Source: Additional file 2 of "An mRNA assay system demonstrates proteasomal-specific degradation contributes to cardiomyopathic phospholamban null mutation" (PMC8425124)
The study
The authors make heart muscle cells (cardiomyocytes) from H9 human embryonic stem cells, using a protocol based on Wnt signalling modulation. They transfect them with chemically modified mRNAs encoding normal phospholamban or the L39X mutant, which is linked to cardiomyopathy, and ask what happens to the mutant mRNA and protein.

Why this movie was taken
It documents the cells before those experiments. To limit well-to-well variation in differentiation, cells were collected at day 23 with trypsin, passed through a 100 µm mesh, blended and re-seeded on Matrigel-coated 12-well plates (2 million cardiomyocytes). This is a bright field video of the re-seeded cells at day 26 of differentiation, three days later; the experiments used cells from day 28.5 to 30. There is one panel, with no fluorescent marker, and no transfection or drug treatment is described for this movie. Frame interval, playback speed and scale are not stated, and no clock or scale bar is visible in the frames seen.

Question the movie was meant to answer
What state are the re-seeded cells in at day 26: how are they arranged, and is there any movement, where in the field and with what timing?

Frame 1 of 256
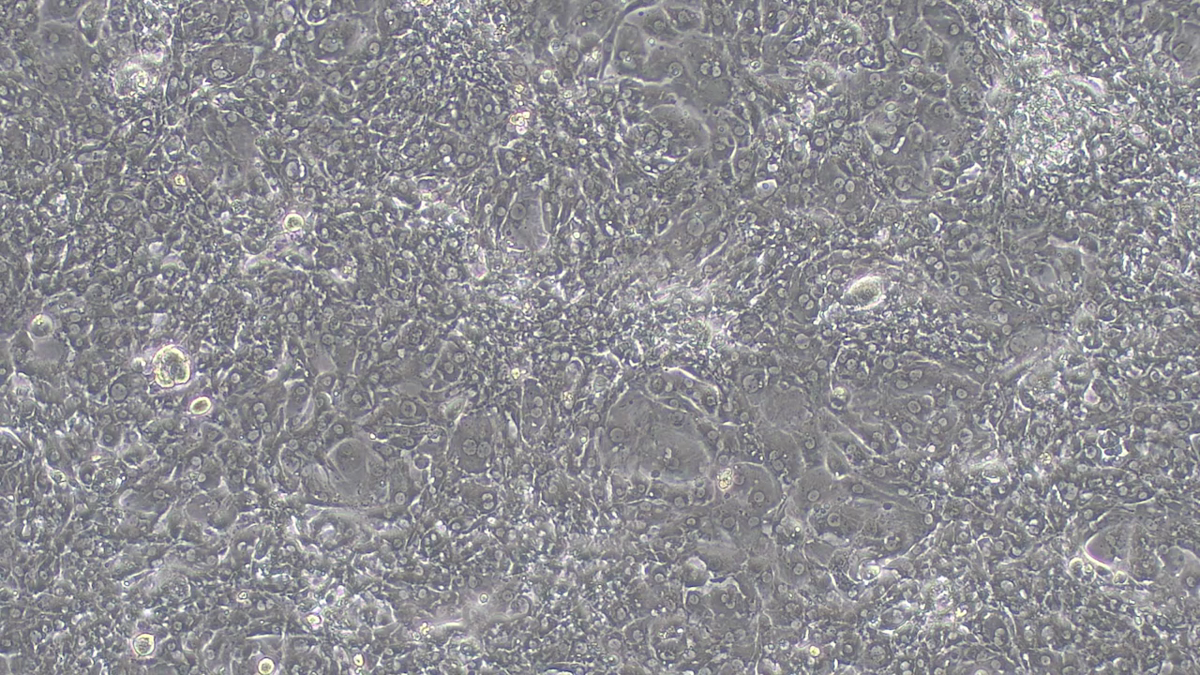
These are cardiomyocytes made from H9 human embryonic stem cells, three days after trypsin broke up their original culture and they re-attached to Matrigel. Such cells are known to fire spontaneously: a calcium-release and membrane clock depolarises them, calcium entry triggers more release from the sarcoplasmic reticulum, myofilaments shorten, and SERCA pumps calcium back so the cells relax. Phospholamban restrains SERCA, so the later mRNA experiments put its normal and L39X forms into cells where it has a working role. Here nothing has been transfected; the test is whether the blended cells have rebuilt a connected, contracting sheet.

The cells have re-attached and spread into a nearly confluent layer, with no large bare gaps. It is uneven: densely packed small cells, piled up in places, surround islands of broad, flat cells whose round nuclei and nucleoli show clearly. The flat cells may be well-spread cardiomyocytes or non-myocytes left over from differentiation; without a marker, shape cannot decide. A few rounded, refractile cells and clumps sit on top, probably dead or poorly attached after re-seeding. Contact this close would allow gap junctions to couple neighbours, but one still frame cannot show beating; displacement that recurs and reverses would.

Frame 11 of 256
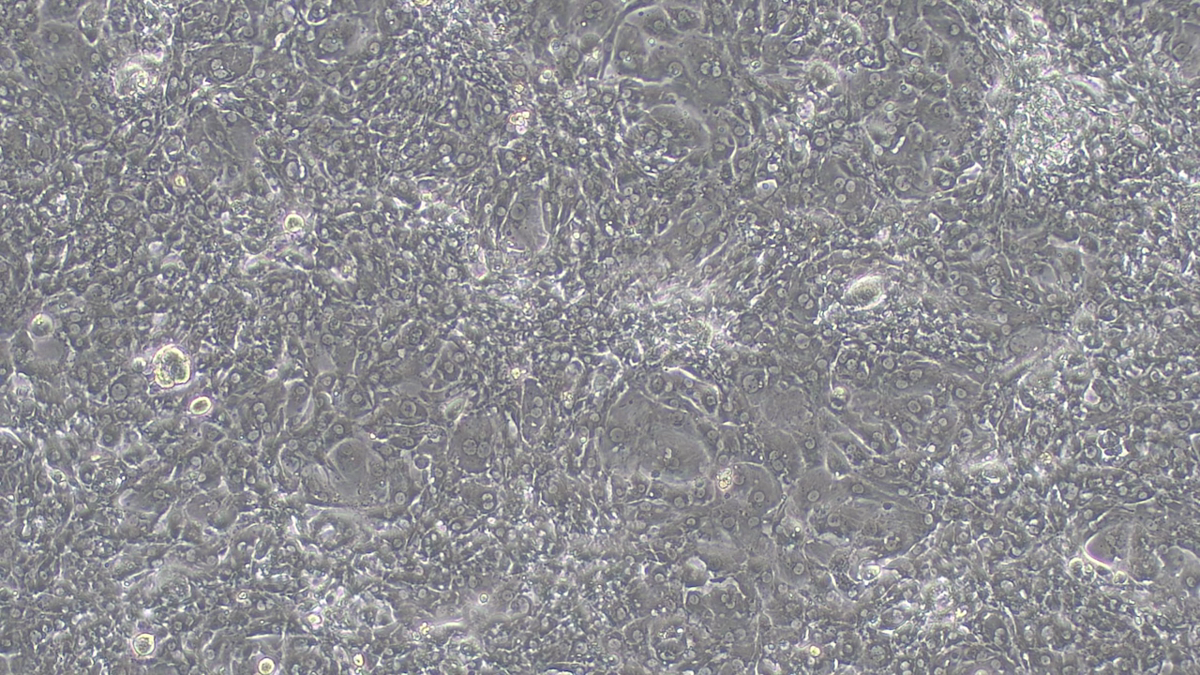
The cardiomyocytes rest for about nine frames and then begin to contract. Through frame 9 the packed cells, the flat-cell nuclei and the attached refractile bodies keep their positions. At frame 10 the first cells are pulled slightly, most around the upper flat islands and the dense clump at the edge of the field. By frame 11 displacement has spread through the packed areas, including the central patch. Neighbouring groups move in different directions while the average position of the field stays put, so this is local traction and not stage drift.

The quiet frames fit diastole, when cytosolic calcium is low and pacemaker currents bring the membrane toward threshold. The change fits early systole: in such cells L-type calcium entry triggers further release from the sarcoplasmic reticulum (PMC3069979), and the myofilaments then shorten. No other treatment is described for these cells, so the beat is probably spontaneous. Shortening is still in its first third or so if the beat grows much further, and recoil has yet to be seen.

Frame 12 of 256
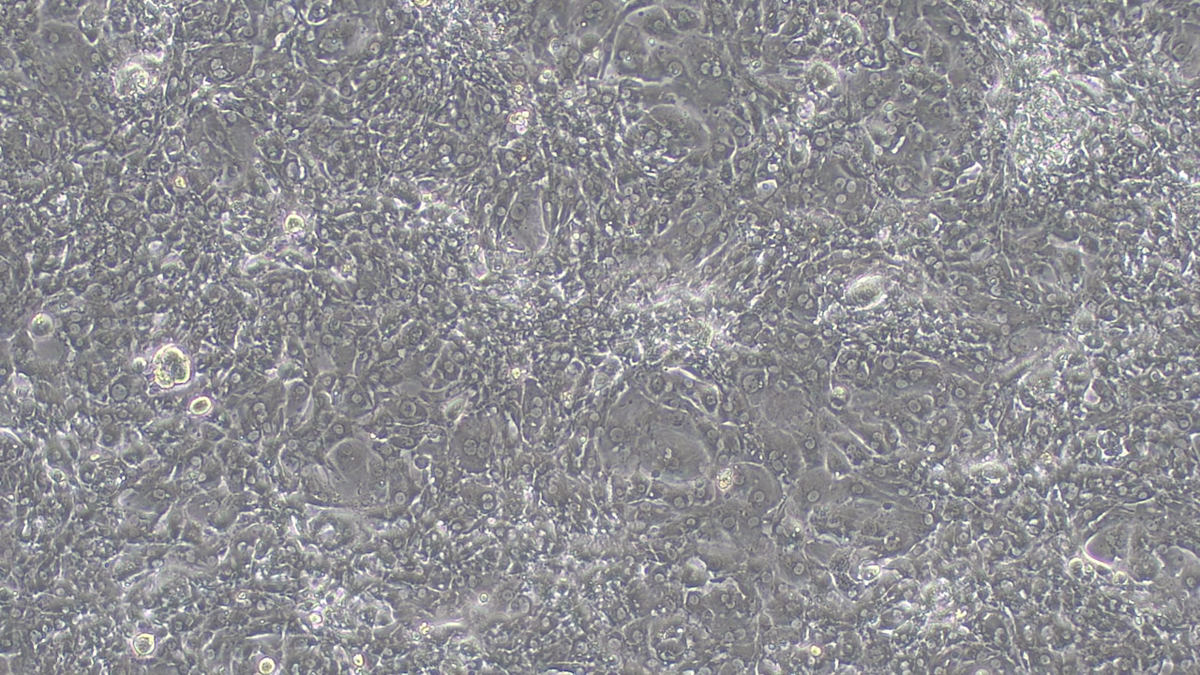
The layer is contracting as one sheet. In this single step the cells make the largest pull so far, roughly doubling their displacement. It involves packed cells on both sides of the field and in the central patch at once. Neighbouring groups are drawn in different directions, some toward one another, and cell edges soften or brighten as cells are pulled and probably thicken. The left refractile clump and the rounded cell beside it move little, and the average position of the field does not change, so neither drift nor refocusing of the whole image explains it.

Such simultaneous shortening fits an action potential shared through gap junctions: calcium enters through L-type channels, ryanodine receptors release more, and myofilaments pull on neighbours and on the Matrigel. In human embryonic stem cell-derived sheets, impulses have been measured at up to about 120 mm per second at day 28 (PMC5339708), fast enough to cross a microscope field within about a frame at ordinary video speed. Recoil is the remaining test of a twitch.

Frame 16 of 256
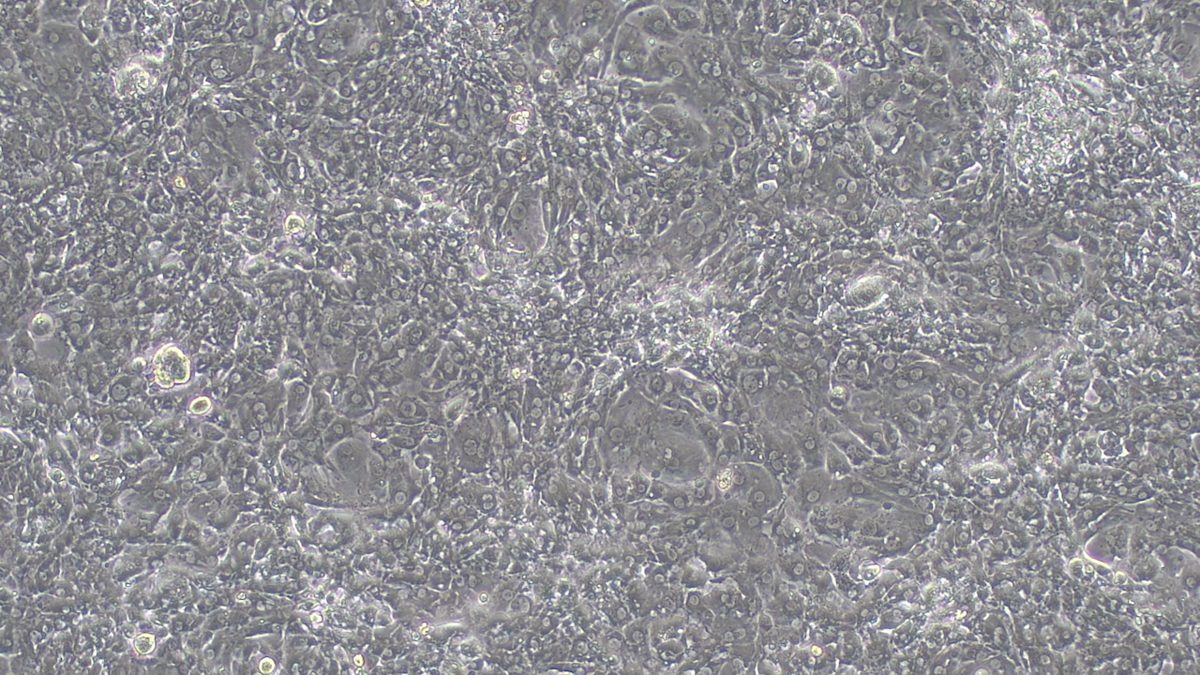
The cardiomyocytes continue to shorten over these four frames, more slowly as they go, as expected when force nears its peak. Cells on both sides of the field advance together, so the right side is not a late recruit. The pull is strongest beside the dense clump on the right, where cells are drawn toward the clump. Packed cells near the lower left edge and those in the central patch are pulled clearly too. The flat islands are not still: those at the upper right are dragged along with the nuclei inside them, and the large refractile body shifts with the cells beneath it. The broad flat cells below the central patch move least.

The uneven map fits cells that shorten against firm attachments to Matrigel and to one another, so that stronger or better-aligned groups stretch their weaker neighbours. The flat cells could be passive passengers or weakly contracting cardiomyocytes; movement alone cannot decide. Relaxation has not begun.

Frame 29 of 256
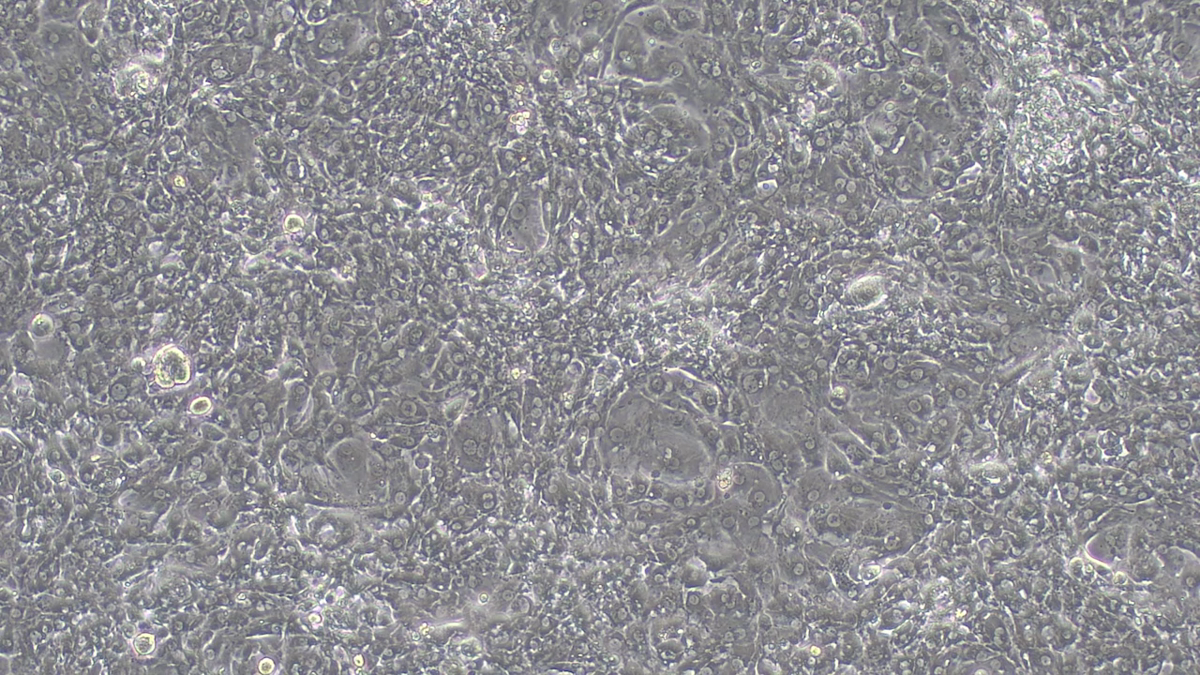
The layer completes its contraction and is now partly relaxed. The cells reach full shortening by about frame 18 and hold it until about frame 25. At the peak the strongest pull, beside the dense clump, moves cells about a third of a nuclear diameter, while typical cells move far less. From frame 26 they recoil along the paths they took inward, and by frame 29 displacement is close to half its peak. Cells around the upper flat islands and the clump start back slightly earlier than those at the opposite side of the sheet.

Build-up, hold and reversal in the same cells establish a beat. The hold fits a period when calcium keeps cross-bridges cycling under a lengthy action potential. The recoil fits calcium removal by SERCA, under phospholamban's restraint, and by sodium–calcium exchange, with stretched cells and matrix pulling the layer back. Calcium itself is not reported here.

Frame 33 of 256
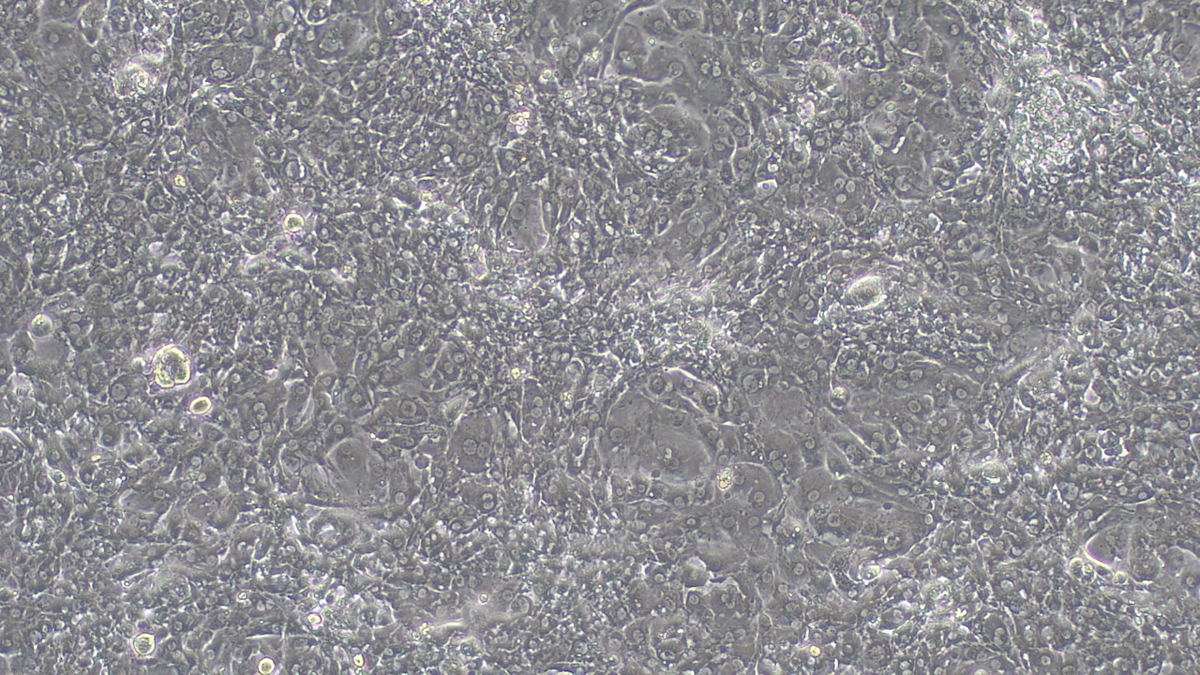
The cardiomyocytes keep relaxing. Over these four frames displacement falls from about half of its peak to about a quarter, and the rapid part of the recoil ends near frame 31. The central patch regains most of its resting outline, and cells beside the dense clump and in the upper flat islands slide back toward where they began. The return is shared across the field.

Fast recoil followed by slowing suggests that most cross-bridges have detached, while a small deformation remains. Cytosolic calcium may still be falling toward its diastolic level as SERCA and sodium–calcium exchange finish their work, or the stretched cells and Matrigel may be recovering slowly as viscoelastic materials. Movement alone cannot separate these. From half-shortening to half-relaxation the contraction lasted about 18 frames, roughly 0.6–0.7 seconds if the movie runs at ordinary video speed.

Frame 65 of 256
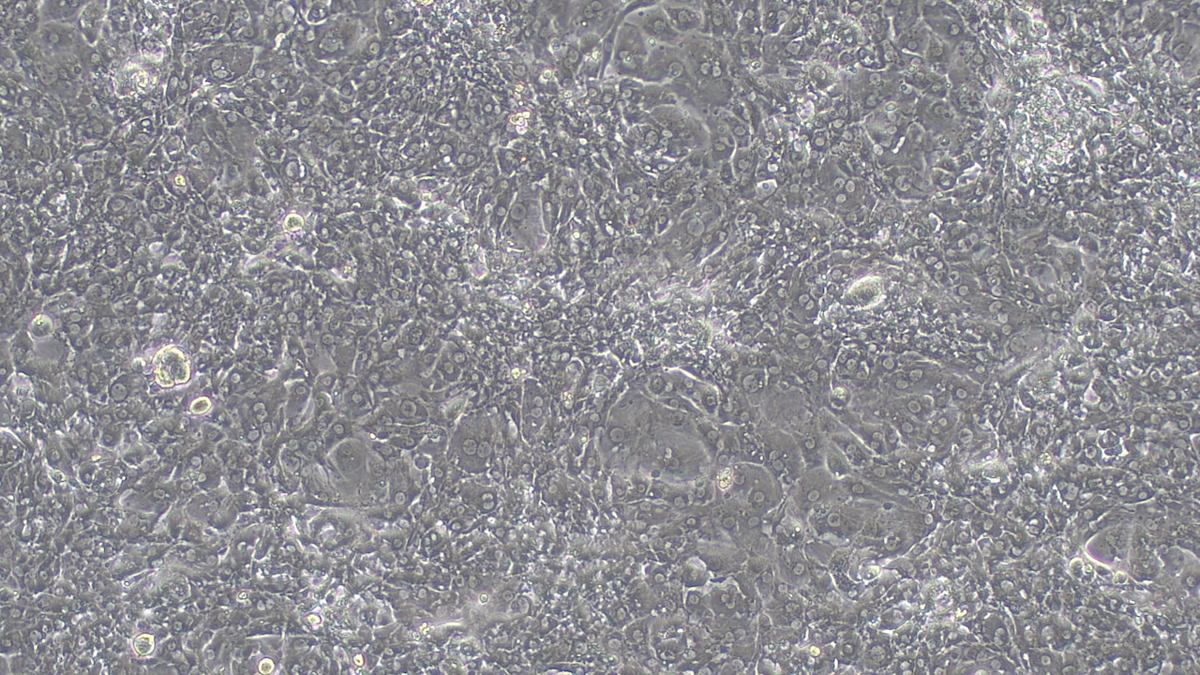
The layer finishes relaxing and starts no new contraction over these 32 frames. The quarter of the displacement left at frame 33 fades gradually, to about a tenth by frame 50 and about a twentieth by frame 65. The creep is too slow to notice between neighbouring frames, but it continues in the direction of the earlier recoil. Nuclei, packed cells and attached refractile bodies otherwise keep their arrangement.

This long tail fits late diastole: the last calcium-dependent tension may be decaying, or the cell layer and Matrigel may be recovering viscoelastically. Phospholamban's restraint of SERCA could prolong the calcium part, but nothing here measures calcium. Beating at intervals longer than a second is ordinary in such cells; single stem-cell-derived cardiomyocytes in one video study beat 12 to 66 times a minute (PMC3984432). The absence of migration or detachment is as expected in a settled layer over so short a recording.

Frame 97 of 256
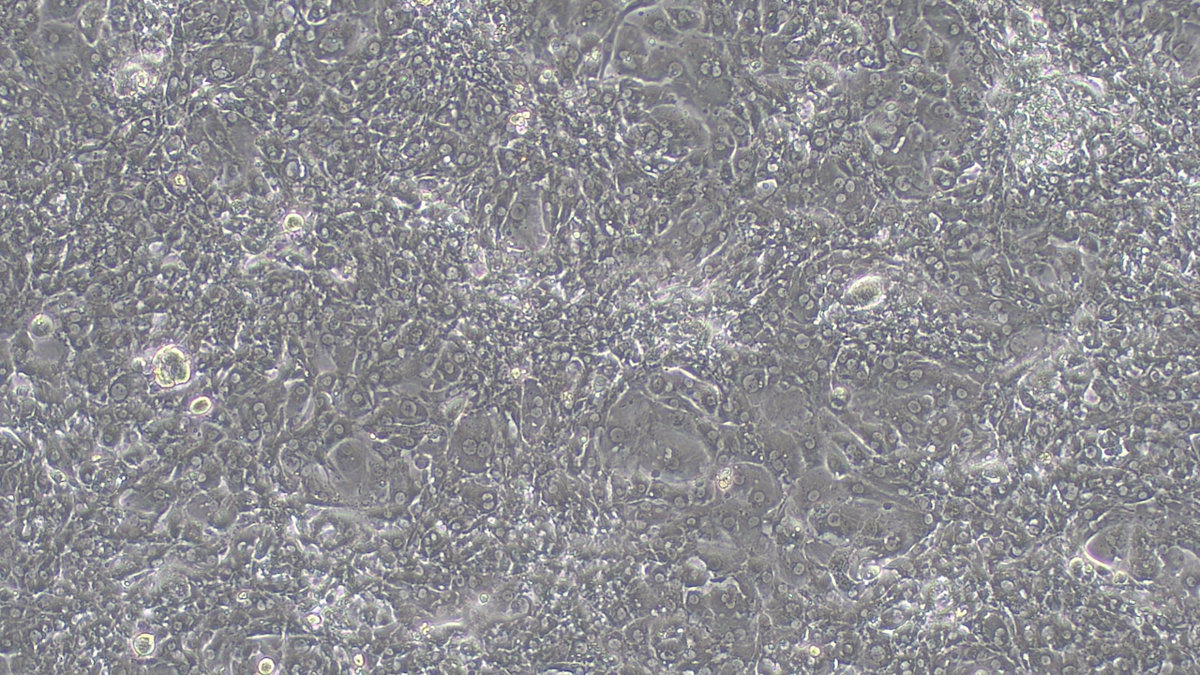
The cardiomyocytes are at rest. The last trace of recoil disappears over this interval, and the packed cells around the large refractile body, the nuclei of the flat islands and the edge of the dense clump keep their spacing, with no new pull. They have returned to the positions they held before the contraction of frames 10–31, which is what elastic recovery from a twitch should produce and a lasting change of focus should not.

This is a long diastole. In spontaneously active cells the membrane is then drifting toward threshold, driven by pacemaker current and by calcium released from the sarcoplasmic reticulum and exported through sodium–calcium exchange. The pause since the shortening began is already about 87 frames, around three seconds at ordinary video speed. One beat gives no rate, but if pacemaking continues, another contraction should involve the same cells moving in the same directions.

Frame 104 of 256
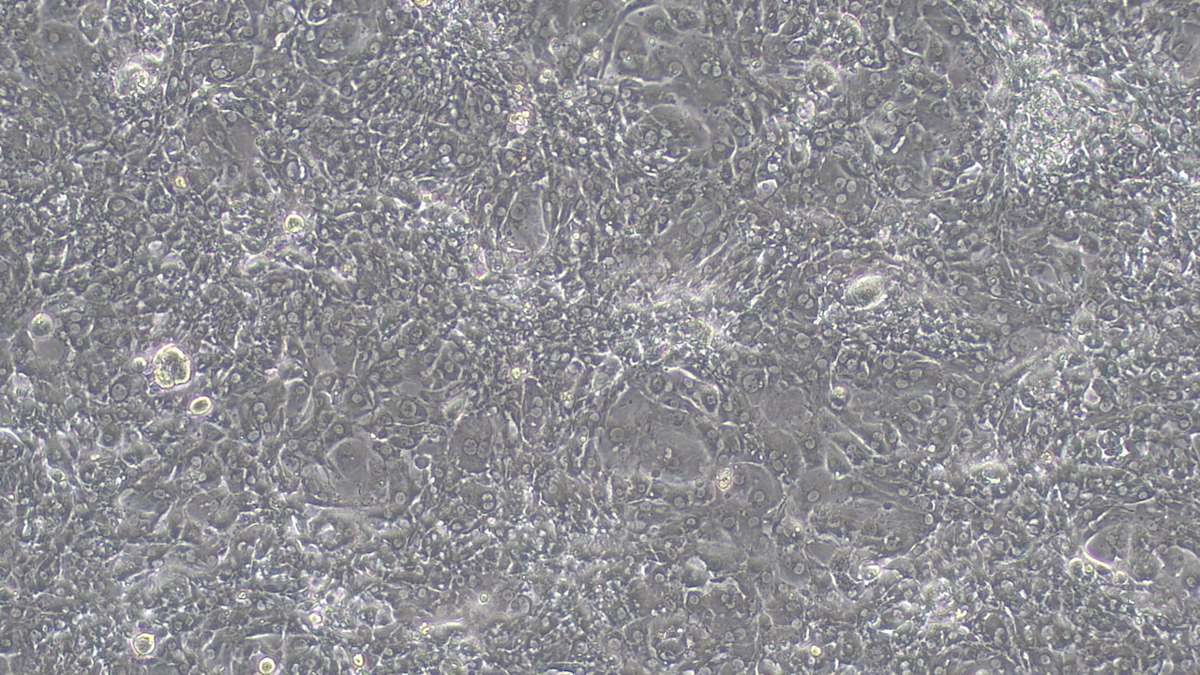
The cardiomyocytes begin a second contraction. They rest through frame 101. Displacement then appears abruptly by frame 102, in about a fifth of its full amount if this beat matches the first, and passes half by frame 104. The same groups move along the same paths as before: cells beside the dense clump are drawn toward it, the central patch deforms, and the upper flat islands are dragged along. Cells around those islands and the clump again lead those at the opposite side of the sheet, by about a frame or less.

This recurrence establishes spontaneous beating of the layer. The onset is about 91 frames after the first, around three seconds at ordinary video speed. Near-synchrony fits gap-junction coupling. The small lead could come from a pacemaker toward that side or from cells there developing force sooner; in another stem-cell-derived sheet, excitation crossed in one direction while contraction started at several sites (PMC7511828).

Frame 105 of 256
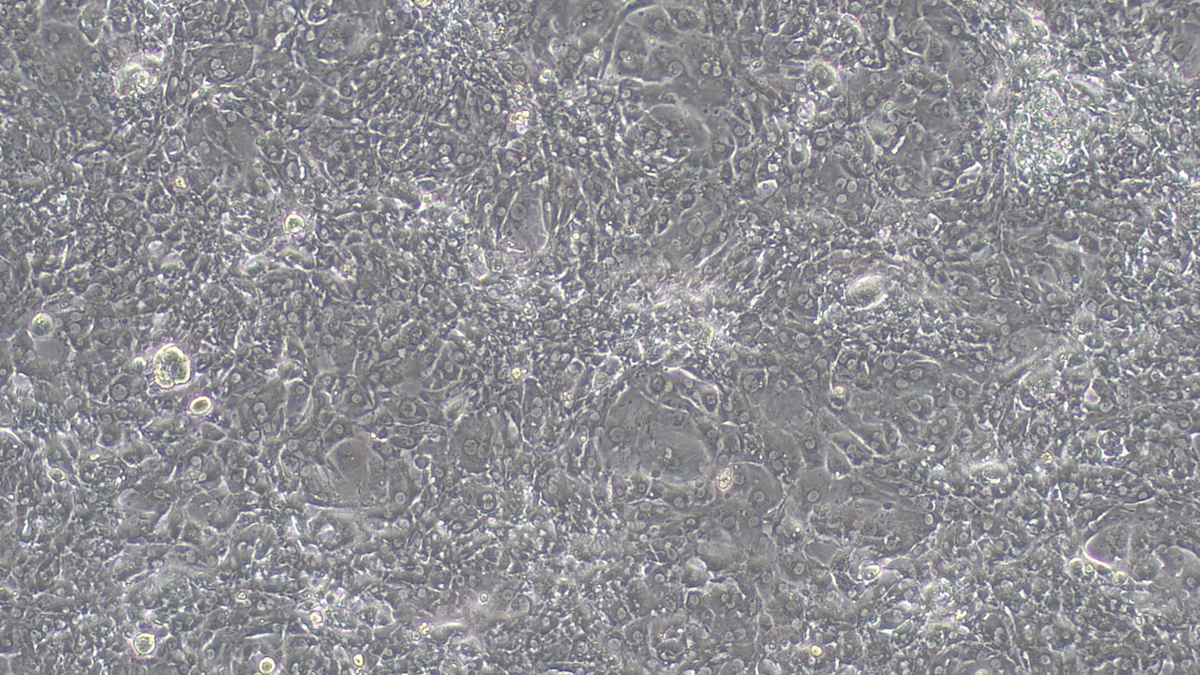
The cardiomyocytes are still shortening. In this one step displacement rises from a little over half to about three quarters of the amount reached in the first beat. It is one of the largest single-frame advances of this contraction, and it occurs on both sides of the field and in the central patch. No part of the layer is yet holding or recoiling.

This is the rising phase of force. Calcium released from the sarcoplasmic reticulum has probably spread through the cells, and myosin heads are still being recruited faster than the stretched neighbours and Matrigel can resist. That the left and right sides advance together argues that they share one electrical trigger. The cells at the side opposite the upper flat islands have almost caught up, so the early lead of the island side is closing, as expected if the delay was less than about a frame.

